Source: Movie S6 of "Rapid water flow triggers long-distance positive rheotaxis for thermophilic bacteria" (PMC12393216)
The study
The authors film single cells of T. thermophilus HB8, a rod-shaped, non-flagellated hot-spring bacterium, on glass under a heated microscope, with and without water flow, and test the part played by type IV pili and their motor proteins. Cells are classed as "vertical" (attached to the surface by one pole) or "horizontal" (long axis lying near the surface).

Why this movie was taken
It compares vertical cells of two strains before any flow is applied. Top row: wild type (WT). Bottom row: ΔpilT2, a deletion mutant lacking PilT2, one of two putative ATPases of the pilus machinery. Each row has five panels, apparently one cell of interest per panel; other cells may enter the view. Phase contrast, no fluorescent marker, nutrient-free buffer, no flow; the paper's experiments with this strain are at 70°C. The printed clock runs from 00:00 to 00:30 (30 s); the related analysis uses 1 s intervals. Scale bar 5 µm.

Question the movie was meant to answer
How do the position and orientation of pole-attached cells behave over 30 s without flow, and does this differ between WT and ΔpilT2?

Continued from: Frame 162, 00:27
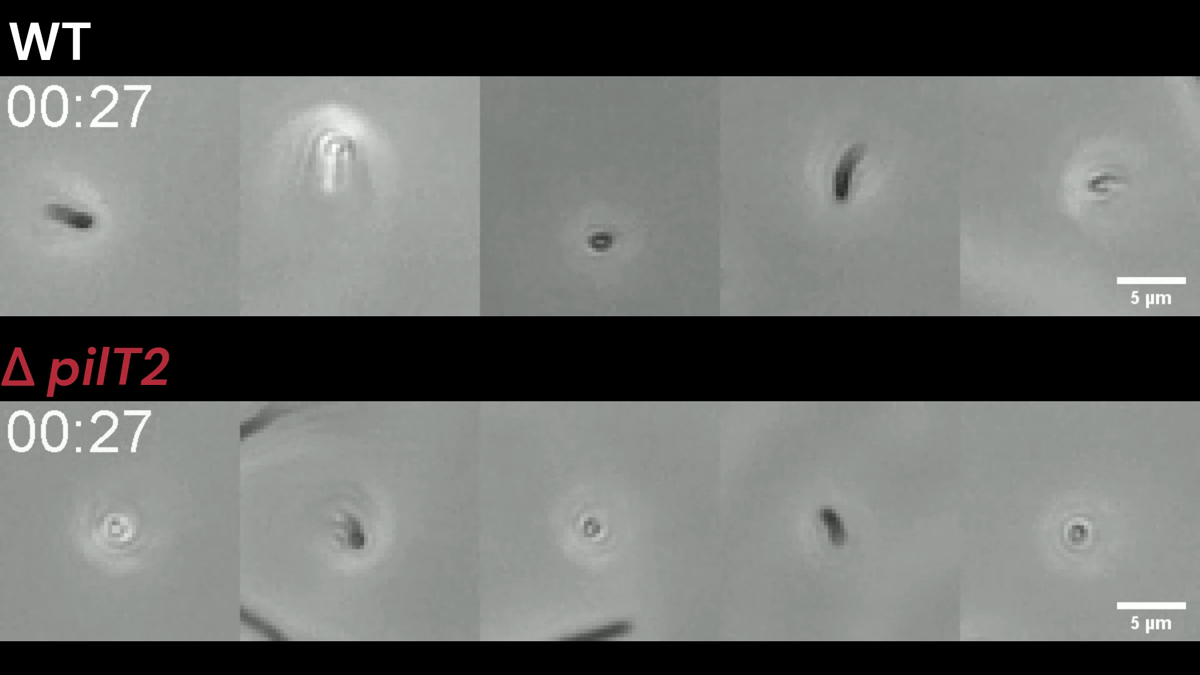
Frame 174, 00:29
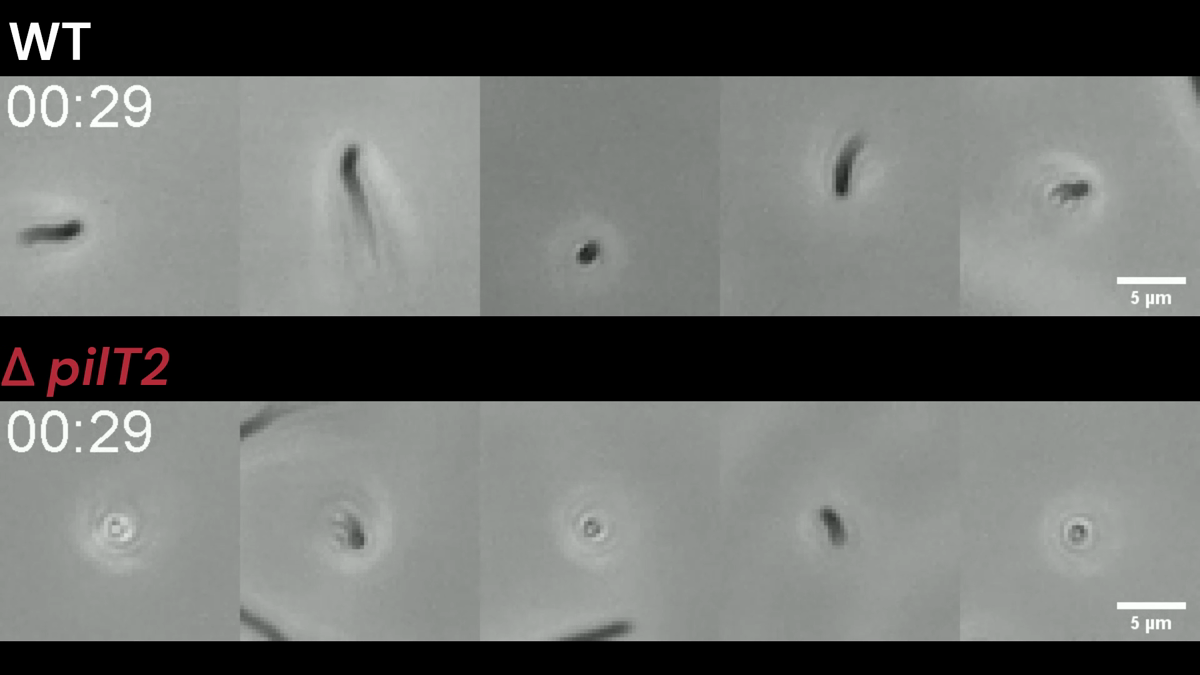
Wild-type cells remain active to nearly the end of the record, and the attached pole again helps set which way a body tips. The first cell drops by 28 s from a raised rod to a fully focused one at least 6 µm long, while its sharp pole shifts about 0.8 µm toward the side it was leaning. The drag-lag lowering I proposed earlier would need the opposite shift, so a pilus probably pulls the near edge of the pole and levers the body down. The cell then partly lifts.

The second cell drops within a second to about 8 µm, its pole nearly still. The third's centre moves about 1 µm while compact, which a lean could partly supply; the fifth stands, then leans. The fourth barely moves after lowering slightly, so pauses persist. A flat wild-type cell has also slid into the edge of the fifth panel.

All five ΔpilT2 cells stay essentially where they began. Across these cells, PilT2 is dispensable for upright attachment but apparently needed for repositioning. The simplest reading is that it powers some of the retraction, either adding force or unbalancing the pulls around the pole; altered pilus number or adhesion remains possible.

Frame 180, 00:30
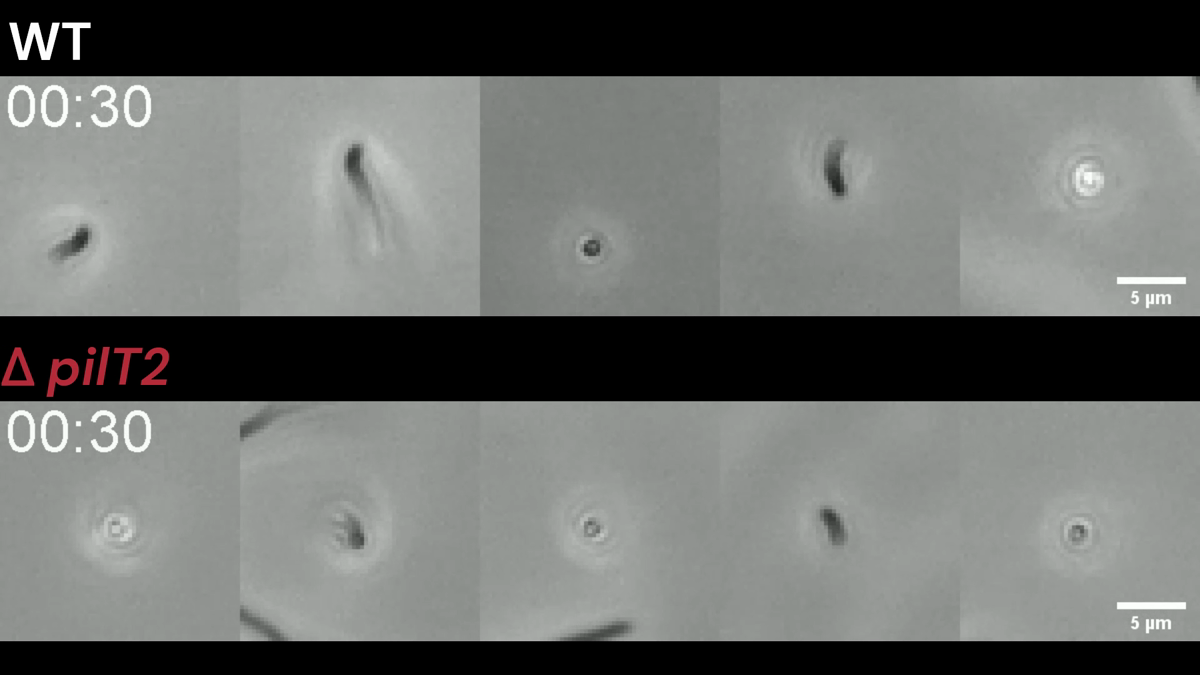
Wild-type cells finish the record still repositioning, so stored energy keeps their poles active through 30 s without nutrients, and posture remains reversible. The fifth stands up within this last second, replacing its leaning rod with a saturated end-on spot little over half a micrometre from its focused pole. The third also becomes fully end-on, its centre moving only about 0.5 µm, which straightening could mostly explain. The fourth swings about 20° over an almost unmoved base; alone, so small a turn could be thermal. The first swings nearly 30° and lifts as its sharp pole shifts about 0.6 µm, so some sideways pulling is likely, while the second lifts slightly.

The ΔpilT2 cells end in their starting places and postures, the third apart by only about 0.2 µm. Upright attachment in either strain therefore outlasts 30 s, but only wild-type cells actively re-aim it. A review of this species proposes that this flapping needs both PilT1 and PilT2, because motors of different strength unbalance the pulls around the pole (PMC12024867). Pili are not visible here, so measuring retraction and restoring *pilT2* would test this directly. In nature, such freedom could let an attached cell turn when flow arrives.

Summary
*Thermus thermophilus* rods hold hot glass by one pole. In wild-type cells this hold behaves as an active ball joint: the body stands, leans and swings about a pole that mostly stays put and only sometimes shifts. Pili were never visible, but polar pili pulled in from different sides of the pole, with PilT2 probably supplying part of that pulling, would explain both levering and dragging. The second wild-type cell, about 9 µm long when shallow at 00:10, stood upright between 00:13 and 00:14, was steep again at 00:24, and ended as a long, leaning projection. The fourth and fifth cells kept their focused poles within about 1 µm for 30 s while tipping in many directions. The first cell's focused pole did move, by nearly 1 µm between 00:19 and 00:20 for example, and it probably also shifted under the upright body at 00:14–00:16. Pauses were brief, and activity continued to 00:30 without nutrients. All five ΔpilT2 cells kept their places and essentially their starting postures, whether upright or leaning. Attachment therefore does not require PilT2, whereas repositioning apparently does.

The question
The movie answers the behavioural question clearly for these cells. Without flow, the centres of wild-type vertical cells shift by one or two micrometres within seconds, mostly because the body pivots, with pole travel of up to about a micrometre added in some. ΔpilT2 vertical cells stay within about 0.1 µm over 30 s, except the third, which tilted slightly from about 00:06, most at 00:09, then partly settled back and stayed 0.2–0.3 µm from its start. Comparing 00:00, 00:06, 00:14, 00:23 and 00:30 shows the contrast. The mechanism is only partly answered. Loss of PilT2 does not mean loss of all retraction: in another movie of this study, beads are still drawn toward the pole of a ΔpilT2 cell. A review proposes that PilT1 and PilT2 together drive this flapping by unbalancing the pulls of several pili (PMC12024867). Five possibly selected cells per strain, invisible pili, no viability check and no complementation leave altered pilus number, adhesion or cell health as alternatives.

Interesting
First, ΔpilT2 cells lack most of the wobble expected of a loosely hinged rod, and in the no-flow part of another movie of this study Δ*pilT1* and double-mutant cells were also nearly still. Balanced pulls through one remaining motor cannot explain stillness when both are missing, so surplus unretracted pili or direct pole adhesion may stiffen the hold there. I am confident of the stillness but unsure of its cause; electron microscopy pilus counts, a pilus-less Δ*pilT2* strain and optical-trap stiffness measurements in each mutant would help.

Second, flat wild-type cells moved (the fourth cell's neighbour slid about 1.5 µm by 00:08, and another entered the fifth panel by 00:28), while flat neighbours beside ΔpilT2 cells stayed put. The same motors may serve both crawling and upright repositioning. Confidence is low to moderate with so few cells; track many horizontal cells in both strains and in a complemented mutant.

Third, the second cell's apparent bend changed as it pivoted (00:21–00:23), as if a naturally curved rod also rolled about its long axis. That could mean pili twist the body as well as tilt it. Confidence is low because blur distorts shape; three-dimensional imaging with an off-axis surface mark, alongside labelled pili, would test it.

